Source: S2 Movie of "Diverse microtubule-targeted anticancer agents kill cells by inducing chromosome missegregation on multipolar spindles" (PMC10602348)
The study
The authors treat cultured human cells with low doses of microtubule drugs, film them for 48 to 72 hours, and follow spindle shape, chromosome segregation and the fate of the daughter cells.

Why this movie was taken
It is one of four example movies (S1 to S4), each showing one category of division. The cells are MCF10A (human, diploid, wild-type p53) carrying a doxycycline-inducible Plk4 gene, used to produce extra centrosomes. Green is histone H2B-mNeonGreen (chromosomes and nuclei); red is mScarlet-tubulin (microtubules). The series used 1 nM paclitaxel or 1 nM vinorelbine, with or without 2 μg/mL doxycycline, plus controls; which treatment this cell received is not stated. Single panel, 40× objective; five z-planes 2 μm apart were taken every 4 to 5 min. How the planes were combined for the movie is not stated. No clock or scale bar is visible in the first and last frames; the movie has 31 frames.

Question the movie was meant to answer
How is the spindle organised as the cell goes through mitosis, and how are the chromosomes divided?

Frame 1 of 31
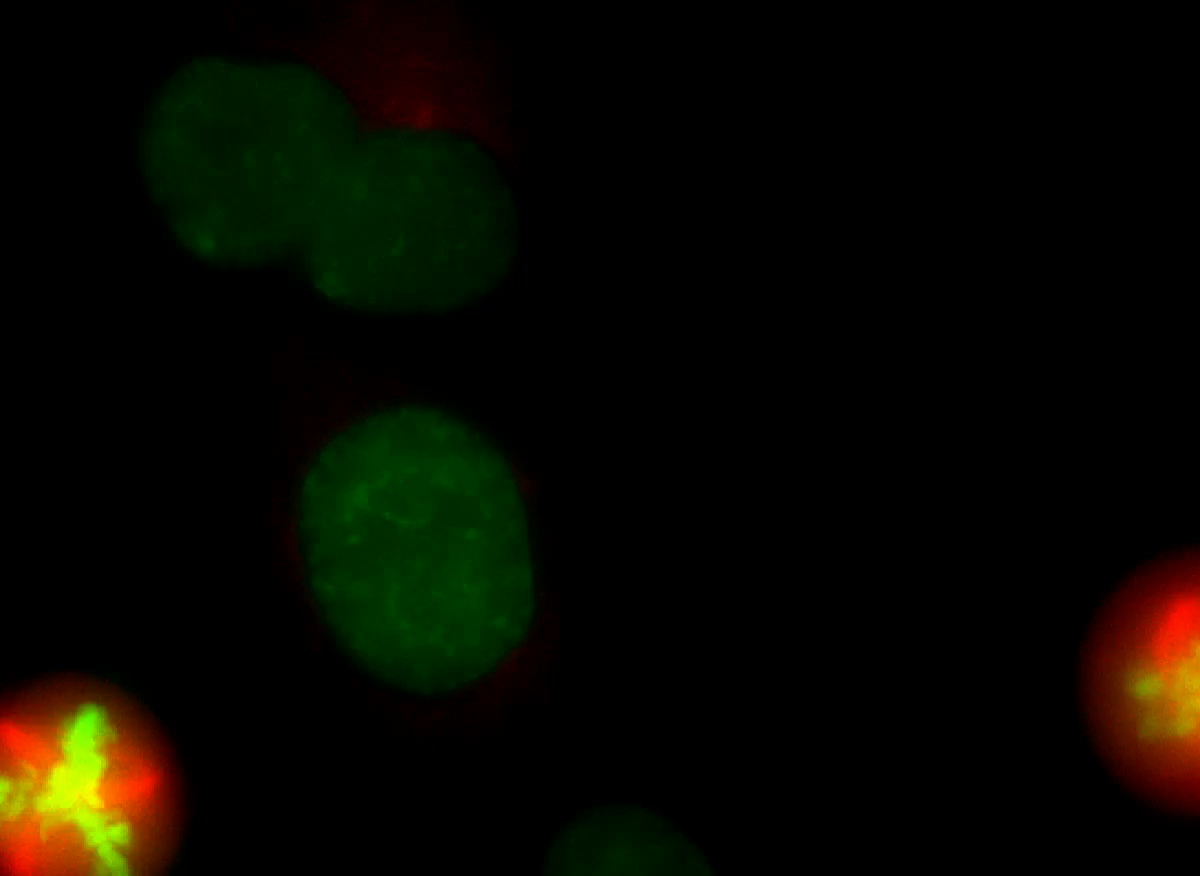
These human mammary epithelial cells divide by building a spindle from microtubules. Normally two centrosomes organise two poles, microtubules from each pole attach to sister kinetochores, and the chromosomes line up on one plate. The spindle checkpoint delays anaphase until kinetochores are attached. Extra centrosomes made by Plk4, or low-dose drugs that disturb microtubule dynamics, can give a spindle additional poles. Cells may then cluster those poles back into two or divide in several directions, and the movie asks which happens here and where the chromosomes go.

The central cell is still in interphase: H2B fills a large, smooth-edged oval nucleus with finely textured, uncondensed chromatin, and tubulin around it is faint, as expected for a flat cell with a spread microtubule array. Its large nucleus could mean G2, but that is a guess. Above it, two abutting nuclei sit beside a tubulin focus, probably a centrosomal array; whether they share one cell is unclear.

The rounded cell at the lower left is already in mitosis and abnormal. Its condensed chromosomes form a branched, roughly three-armed plate, with tubulin concentrated between the arms at about three sites, indicating a multipolar spindle before anaphase. Another rounded mitotic cell, at the opposite edge, is too cropped to count its poles.

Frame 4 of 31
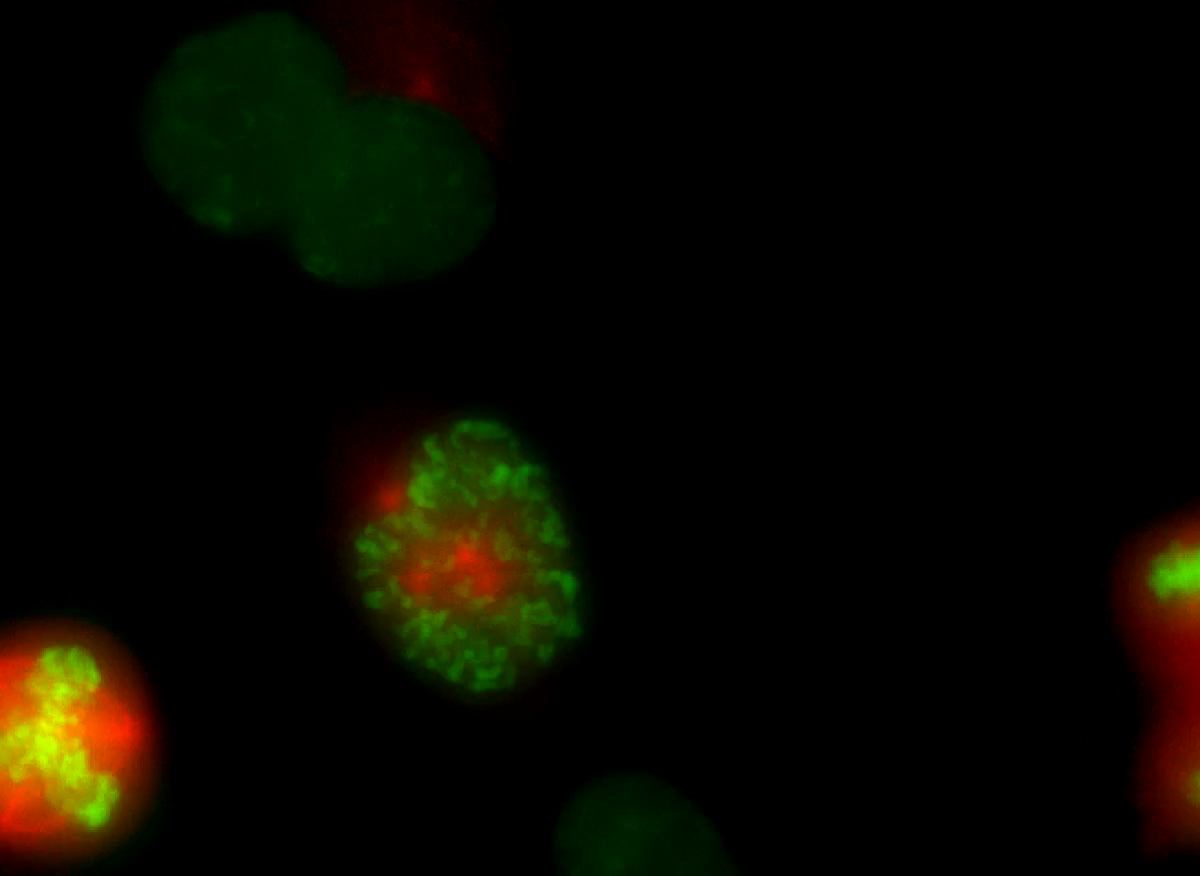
The central cell enters mitosis with more than two microtubule-organising sites. Its entry within about 10 minutes shows the earlier nucleus was in late G2 or already starting prophase. By frame 3, H2B has become granular as chromatin condenses, and tubulin marks four foci, two at the nuclear edge and two over the nucleus. Foci this early, before a spindle exists, are probably centrosomes that have matured and separated, rather than poles that split later under spindle forces. Where they came from is open: Plk4-driven duplication, an earlier failed division that left a cell with doubled centrosomes, or drug-induced foci would look alike, because tubulin does not mark centrioles.

One frame later, distinct chromosomes ring a central tubulin mass with several foci, while another focus stays at the periphery. The nuclear envelope has probably broken down, letting microtubules reach the kinetochores: this is prometaphase.

The lower-left cell keeps its branched plate, its arms broader now, but clear anaphase separation is not visible. The cropped cell at the opposite edge has separated its chromosomes and begun furrowing.

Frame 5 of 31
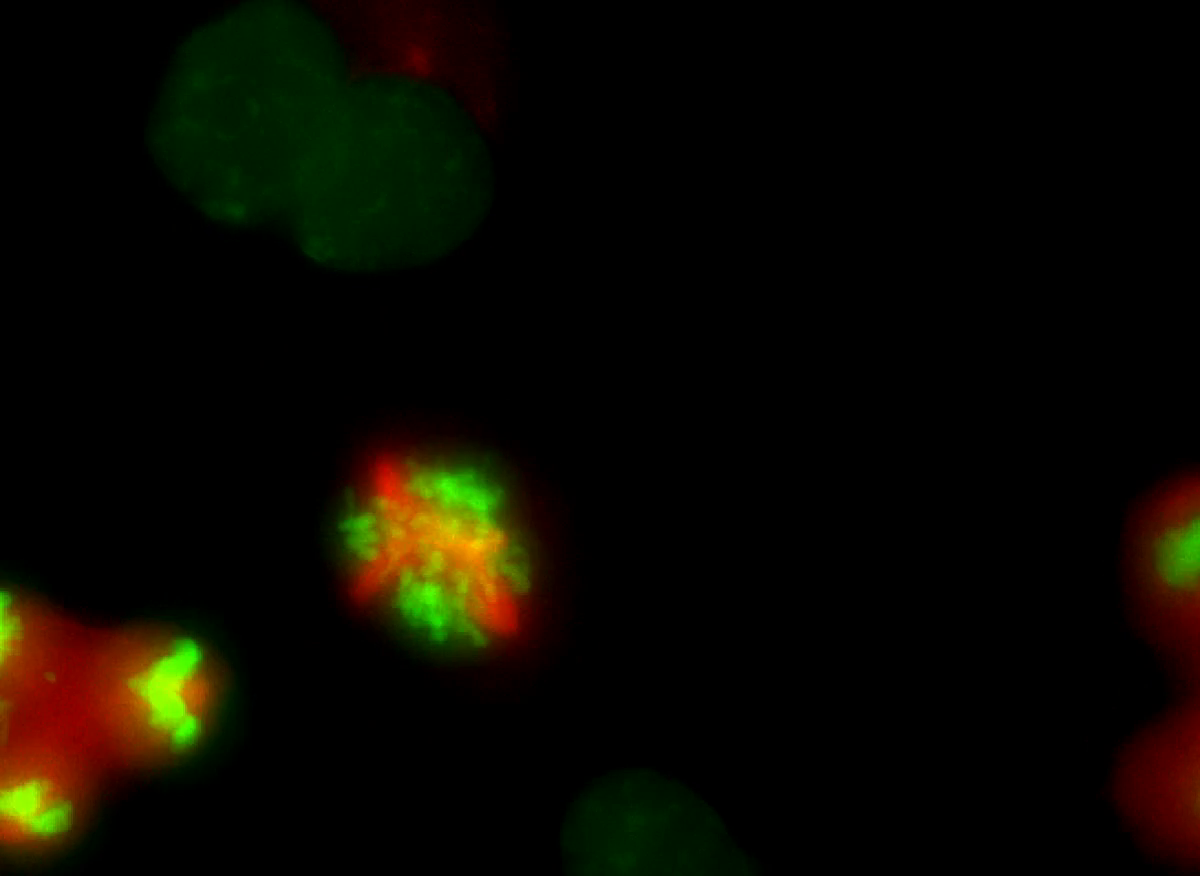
The lower-left cell enters anaphase and sends its chromosomes in three directions, confirming the multipolar spindle suspected earlier. In one 4 to 5 minute interval its branched plate becomes three separate H2B masses, and the cortex indents between them as furrowing begins. The fully visible mass forms a V opening toward its tubulin-rich pole, as expected if that pole draws sisters from two arms of the plate. The checkpoint was evidently satisfied or overridden despite the extra pole. Because each chromosome supplies only two sisters, three daughters cannot all receive a full set. A faint H2B speck between the masses may be a chromosome left behind.

The central cell turns its foci into a four-pole prometaphase spindle. Three long tubulin arms and one short arm each end in a peripheral tip, matching the four foci of prophase, and chromosomes gather into clumps between them. Motors and growing microtubules probably push the central foci outward while kinetochores capture fibres. The short arm lies close to one of its neighbours, so those two poles may be only partly separated, and later clustering remains possible.

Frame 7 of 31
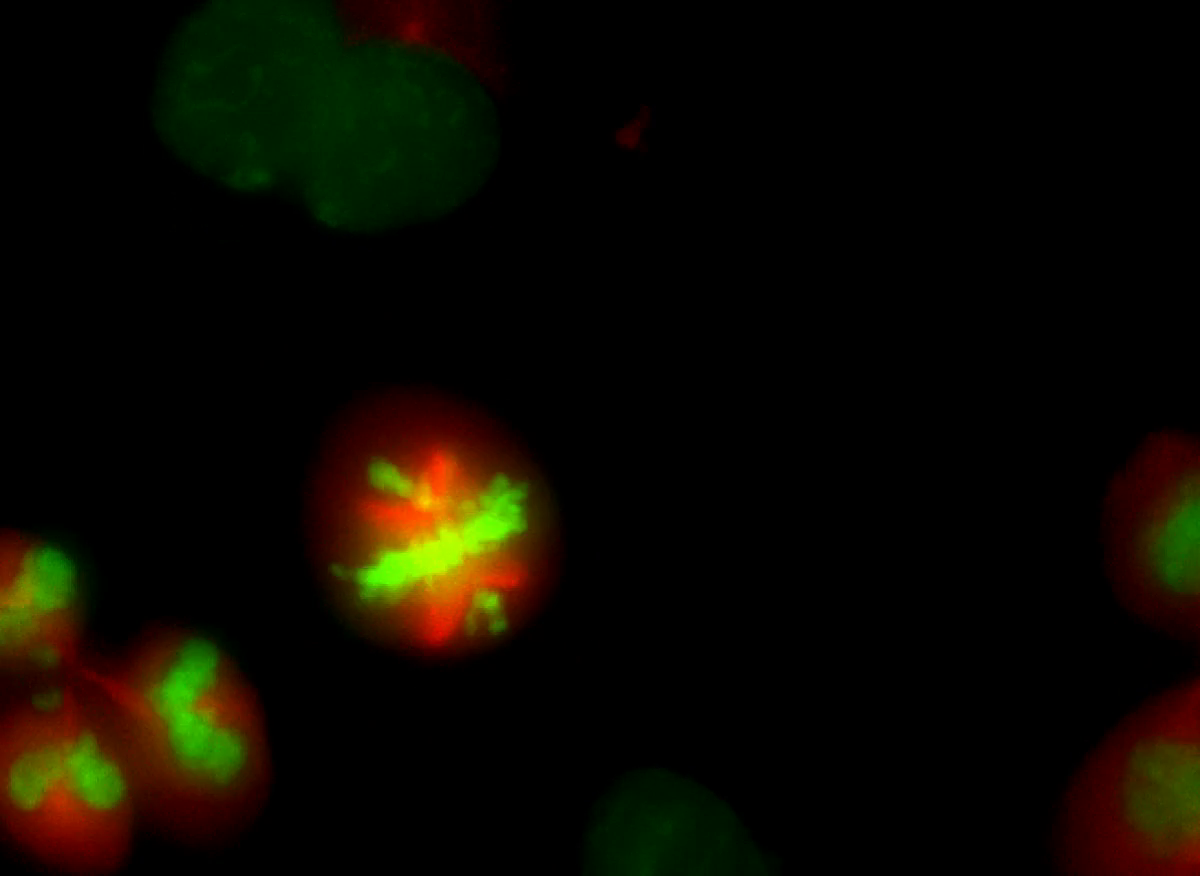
The central cell is gathering its spindle poles into two pairs. One interval earlier, tubulin had opened into a four-pole cross with chromosome clumps between the arms. Now two poles lie on each side of a dense main plate, and small chromosome groups remain between the poles within each pair. Most chromosomes are therefore aligned between opposing pairs, as in a pseudo-bipolar spindle. In other cells with extra centrosomes, HSET (KIFC1) and dynein, with cortical forces, draw poles together; that probably applies here. Clustering is incomplete, and in other cells passing through a multipolar stage favours merotelic attachments (PMC2719800), so missegregation remains a risk.

The lower-left cell's furrows have squeezed the midzone microtubules into thin bridges meeting between three lobes, though abscission is not shown. Its chromatin broadens and dims, suggesting telophase decondensation. Two H2B bodies stay near the junction, strengthening the case for chromosomes left behind.

The daughters at the opposite edge are re-forming nuclei.

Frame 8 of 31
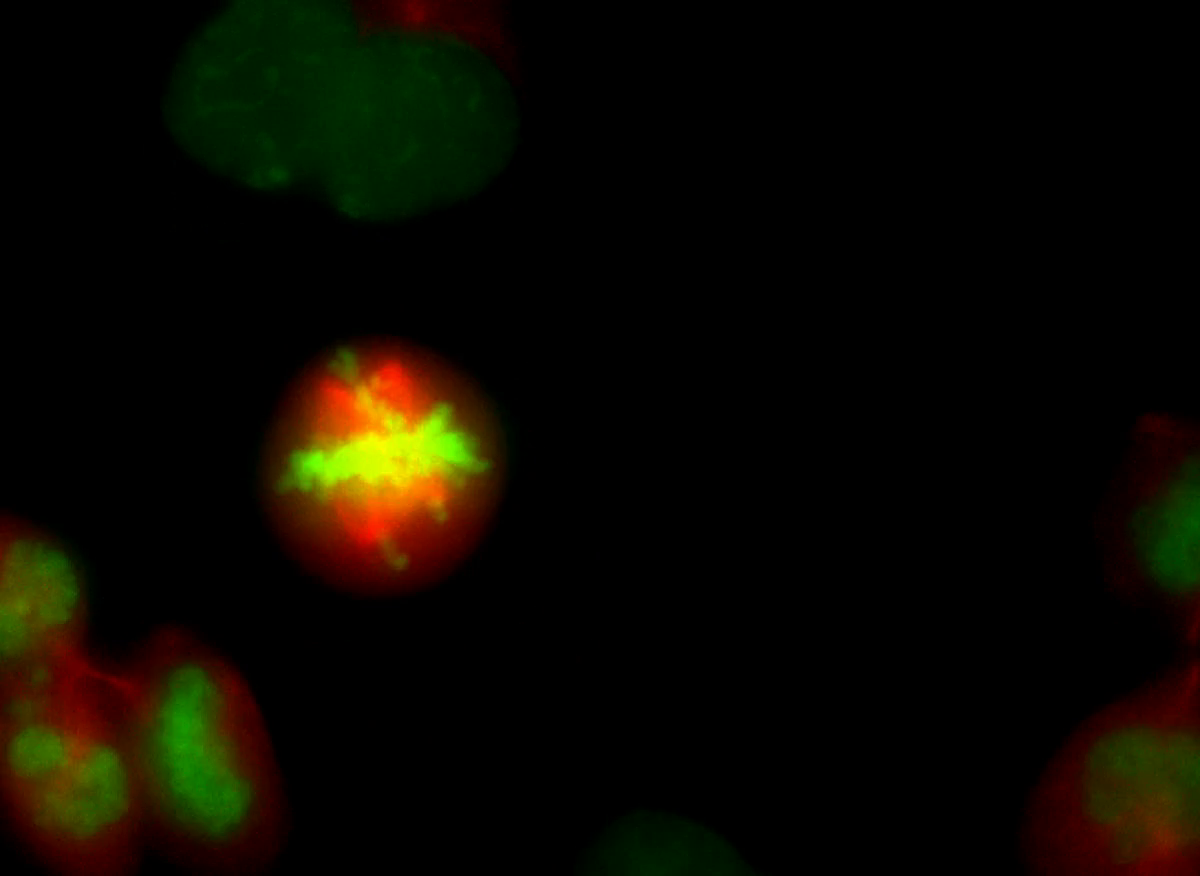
The central cell remains before anaphase while its spindle turns and its poles stay only partly clustered. The main plate has rotated along with the poles, probably through dynein pulling on astral microtubules at the cortex. On one side, tubulin still marks two poles, now closer together, with a chromosome column running between them into the plate. On the other, one pole dominates and a weaker focus lies nearer the plate; the poles may be merging, or one may have tilted out of focus. A few chromosomes there remain off the plate, one beyond the dominant pole. If their kinetochores are unattached, they could sustain the checkpoint, but merotelic attachments could escape it.

The three lower-left daughters are rebuilding interphase nuclei: H2B becomes smoother and broader, while tubulin bridges still join the cells. One daughter's chromatin forms two rounded lobes, perhaps because its two chromosome arms were enveloped separately. The small H2B bodies near the junction persist and may become micronuclei.

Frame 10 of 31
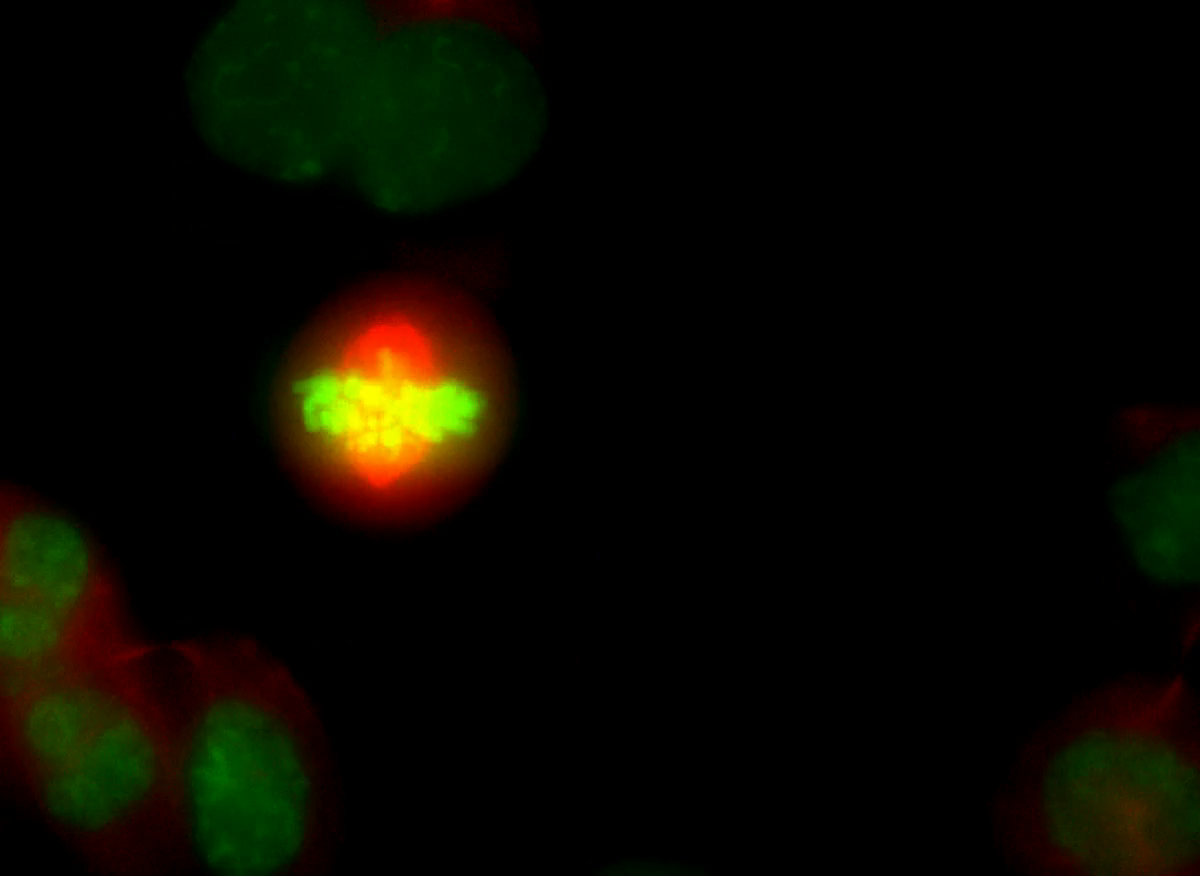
The central cell has clustered its four poles into a nearly bipolar spindle and brought most stray chromosomes onto the plate. One interval earlier, the two separate poles on one side had already drawn into a broad tubulin mass with one dominant tip, while a chromosome still sat beyond it. Now each side has a single tubulin cap, one broad and one pointed; the broad cap may still hold unfused poles. The polar chromosome is no longer visible there, so it has probably congressed, perhaps carried along microtubules by CENP-E, although it could lie out of focus. One chromosome projection still points toward the broad pole, and the plate's thick, granular centre suggests incomplete alignment or a tilted spindle. Anaphase has not begun. Merotelic attachments made during the four-pole stage could persist unseen.

The three lower-left daughters are flattening, and their nuclei look increasingly like interphase ones. Two daughters have paired or lobed nuclei, and a thin tubulin bridge still links neighbours. The small H2B bodies have lost their sharp outlines, but dim H2B persists between the two lobed nuclei where they lay. The left-behind chromatin has therefore probably dimmed by decondensing rather than disappeared, although the single bodies cannot be followed.

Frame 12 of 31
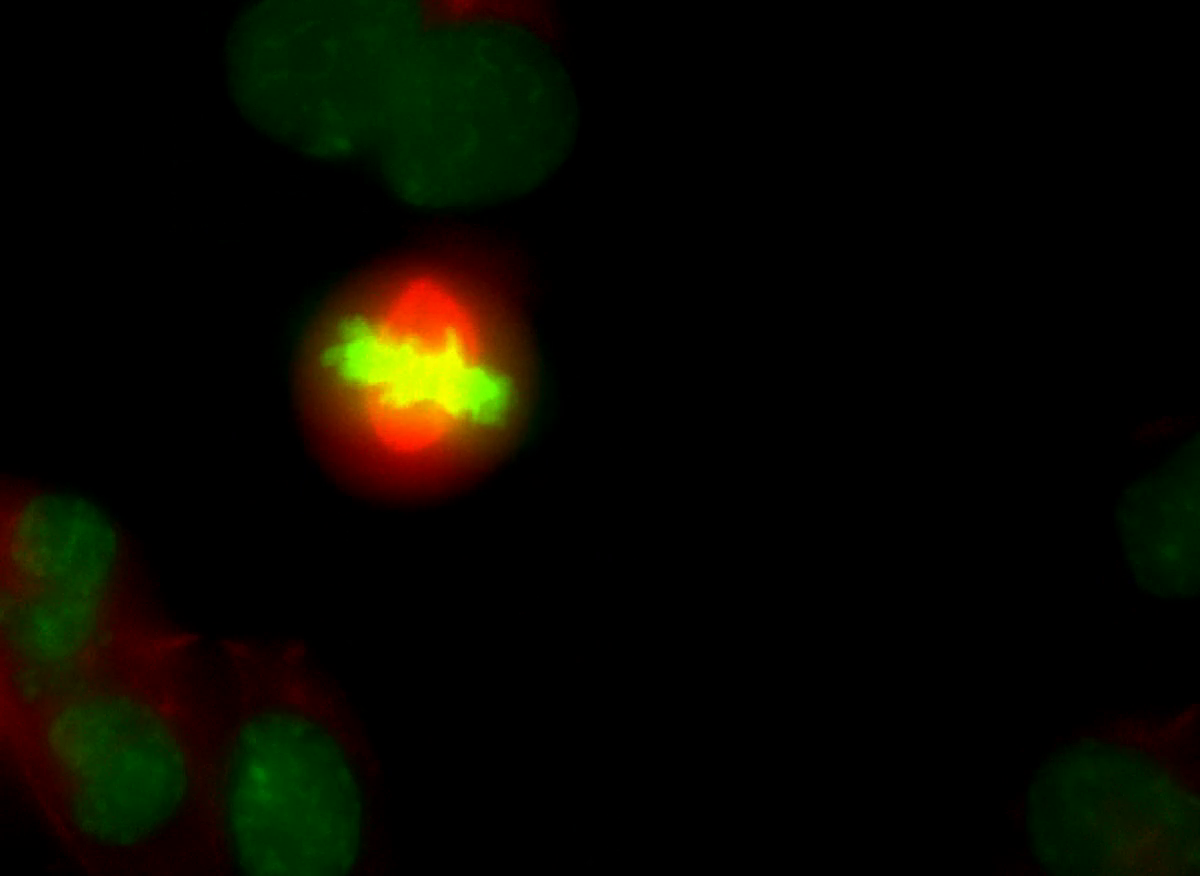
The central cell now holds a compact metaphase plate on a functionally bipolar spindle, still before anaphase. Over these two intervals, the granular chromosomes that spilled toward one pole draw into a narrower band, which fits continued congression, although a less tilted spindle would also look narrower. The formerly broad tubulin cap tapers to a focused tip, suggesting that its poles have clustered more tightly, while the opposite cap is now rounded and could hide a separated pair. The plate and spindle also turn slightly, so cortical forces are probably still acting.

A chromosome projection toward the tapered pole persists. It may be a long arm or an incompletely aligned chromosome, and H2B cannot tell which. About 32 to 40 minutes after probable envelope breakdown, the checkpoint may still be sensing unattached kinetochores.

In one lower-left daughter, the paired nuclear lobes now look nearly continuous, through merging or overlap. The tubulin bridge shows a gap, but abscission remains uncertain.

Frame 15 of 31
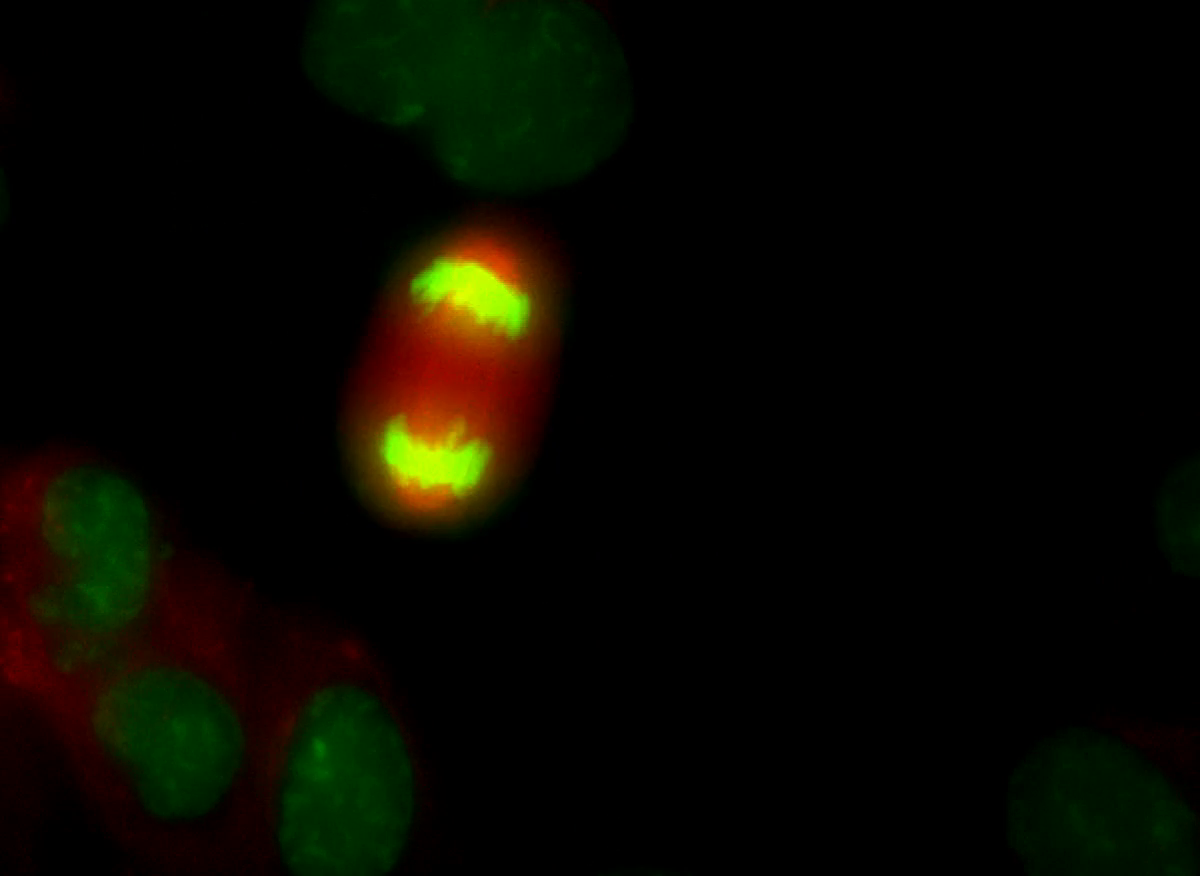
The central cell has entered anaphase and is dividing its chromosomes in two directions, so clustering held and four early poles now act as two. First the spindle finished aligning: the rounded cap tapered to a tip, weakening my suspicion of a separated pair there. An end of the plate that had swung toward one pole then came back into line, and the projection shrank into the plate's edge.

Within the next 4 to 5 minutes, two similar-sized H2B masses moved far apart, implying that the checkpoint was satisfied, APC/C became active and separase cut cohesin. Shortening kinetochore fibres probably pull each mass toward its small tubulin cap, while midzone sliding and cortical pulling lengthen the spindle; the cell has elongated with it. Some arms trail inward, but no chromosome lags in the gap. Merotelic attachments were therefore probably few or corrected, although H2B cannot count chromosomes. No clear furrow has formed.

The three lower-left daughters remain in interphase, one with a notched nucleus.

